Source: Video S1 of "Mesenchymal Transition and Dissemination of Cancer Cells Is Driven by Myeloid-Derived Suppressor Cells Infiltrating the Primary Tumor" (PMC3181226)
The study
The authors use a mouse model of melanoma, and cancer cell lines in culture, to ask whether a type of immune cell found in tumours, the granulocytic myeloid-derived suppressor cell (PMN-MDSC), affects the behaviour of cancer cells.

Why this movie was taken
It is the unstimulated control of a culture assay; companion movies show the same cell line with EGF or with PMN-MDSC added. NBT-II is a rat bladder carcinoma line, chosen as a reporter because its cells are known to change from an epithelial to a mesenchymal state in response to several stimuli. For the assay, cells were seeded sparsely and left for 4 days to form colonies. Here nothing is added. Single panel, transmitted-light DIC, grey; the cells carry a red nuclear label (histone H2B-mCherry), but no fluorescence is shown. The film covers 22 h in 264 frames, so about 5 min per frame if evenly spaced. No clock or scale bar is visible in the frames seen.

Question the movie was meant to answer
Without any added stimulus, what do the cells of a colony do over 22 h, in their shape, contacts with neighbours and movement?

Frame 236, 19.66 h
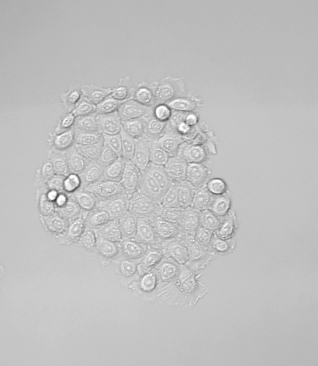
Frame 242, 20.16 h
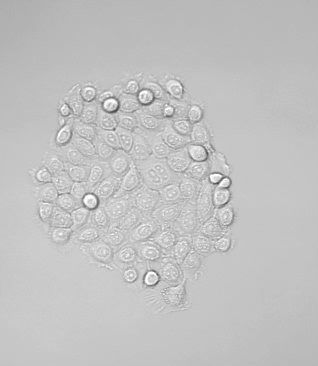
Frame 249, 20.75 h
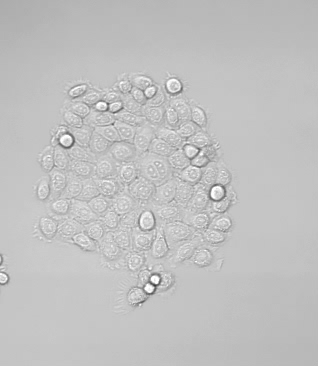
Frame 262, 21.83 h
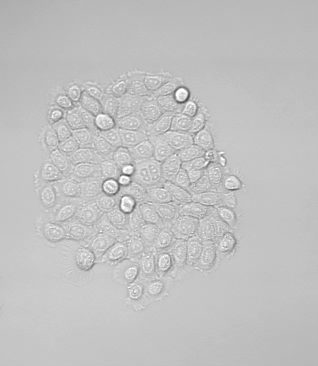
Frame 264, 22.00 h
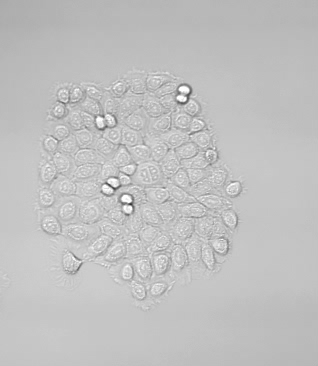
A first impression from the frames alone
One granular, ribbed edge cell travels along the colony rim past its neighbours. Seen: a granular cell with a ribbed fan lies at the lower right at 19.41 h, at the lower tip by about 20.7 h, against the lower left margin by 21.83 h, and is a teardrop there at 22.00 h. By eye this is about six to seven round-cell diameters along the margin in about 2.6 h, with the fringe facing open substrate, while the colony outline hardly shifts. Identity rests on texture and fringe. Inference: it uses the margin as a track, adhering to the sheet on one side and substrate on the other, so cohesion does not mean fixed neighbours. It may be a partially motile state that is neither scattering nor static.

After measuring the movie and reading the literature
Cell crawls round a tumour colony's mobile rim
In one untreated bladder-cancer colony a single flat, fan-shaped cell crawled along the edge, out, back and out again, passing neighbours on its last trip, but other edge cells slide sideways too and for most of the time it moved no more unusually than they did.

What cannot be settled comes first. This is one cell in one grey movie, with no marker of adhesion or cell state, so why it moves this way is untested.

The observation is right, and the excursion is longer than the first reader saw. The granular, fan-bearing cell is continuous in every frame from 140 to 264. It crawls from the right side to the lower tip (121 um net), goes back (112 um), pauses beside a dividing cell, then makes the run the reader described: round the tip to the lower left, 152 um in 2.6 h at about 71 um/h. It stays at the colony rim, and in the last run passes three tip cells on their outer side, its ribbed lamella over open substrate and a thin tether often trailing to the sheet. Different cells taking the shape in turn is ruled out.

The contrast between a traveller and fixed neighbours is only partly right. Unrolling the rim shows that edge cells generally slide sideways in reversing bouts, median 12-31 um/h, faster than the ring inside. A census of 375 other rim segments (47% of seeds, so fast cells are under-counted) places this cell: in 4 of 15 windows it outran every tracked segment, and at frames 244-260 it outran its neighbours by 66 and 52 um, above the 99th percentile of 42. In the remaining windows it was mostly ordinary. Group slides elsewhere on the rim covered as much angle or more (82 against 72 degrees). So sliding along the edge is common in this colony; the fan and the final overtaking run are what stand out.

With EGF, the rim circulates one way at roughly 80-109 um/h. No comparable single cell was noticed in either companion movie, on a sampled look, and the PMN-MDSC movie is hard to read.

"Edge used as a track" is a fair description. "Partially motile state" is not established.

The source paper reports averages and tracks from a common origin; its other NBT-II figures are fixed stains. In its 6-h window this cell travelled about 287 um yet ended 13 um from its start; whether this colony is the plotted one is unknown.

Tangential boundary motion is known in MDCK colonies (PMC7850623), and faster outer rings in free T84 colonies (PMC9943890). What is left as new is one reversing, overtaking, fan-shaped cell. Nuclear tracking of many control colonies with E-cadherin and actin imaging would show whether such cells recur as a distinct state.

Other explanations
1. Different cells take on the fan in turn. Excluded by the every-frame track. Probability 0.02.
2. The margin, colony or stage moves together. Not so in 233-264. Partly so earlier: in 145-160 and 186-212 cells behind or to its right moved the same way, and in 221-233 cells behind moved +13 deg with its +21. In 160-184 directions were mixed: neighbours ahead moved -12 to -18, later those behind -12 to -15. Probability 0.05 for the final run.
3. A distinct, stable partially motile (partial-EMT) state using the edge as a track. For: granular texture and fan in much of the 10 h; the final run is independent. Against: non-granular edge cells slide and reverse too, e.g. the round companion at 172-196; n = 1; no marker. Probability 0.15.
4. A dying or anucleate fragment. Against: cell-sized, a nucleus in many frames (e.g. 165-172), sustained crawling. A separate small ruffling body at upper right may be a fragment. Probability 0.03.

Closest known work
Nearest: PMC7850623 (opened, passages; Comelles 2021): boundary cells of expanding MDCK colonies move radially or tangentially; peripheral cells are reported to rotate both ways when the actomyosin cable is intact. Same: tangential boundary motion. Differs: MDCK, stencil release; overtaking is not mentioned in the passages read.
PMC9943890 (opened, passages): freely expanding T84 colonies rotate, outer cells faster, edge cells stay out of the core. Same: free colony, faster rim. Differs: persistent one-way disc-like rotation; closest to S2.
PMC3086868 (abstract only): fan-shaped fish keratocytes; no colony edge.
PMC6110746 (abstract only): leader cells at wound margins; this cell moves along the margin instead.
Left as new: one fan-shaped carcinoma cell reversing twice along a free rim and overtaking three neighbours.

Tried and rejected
Template tracking in a check lost about a third of seeds and is biased against fast cells; it also contains segments near or above the focal cell: 160-172, a rim cell at 39.8 um v 38.5; 188-200, one at 61.0 v 59.9; 249-264, one non-rim at 86.6 v 91.4 (not checked for mistracking). The velocity field underestimates a lone cell (it read 10-11 deg where the focal cell moved 22-23), so it would also miss other lone overtakers; the per-cell census was added for this, but keeps only 47% of seeds. A check timed out and was redone as a check. The S3 rim map failed (centroid jumps 12 px). Some crops in checks were mis-cut and repeated. No duplicate or spliced frames by frame difference. NBT-II searches returned nothing on margin crawling. My earlier wording "extreme" and "unusually persistent" is withdrawn for all but the final run.

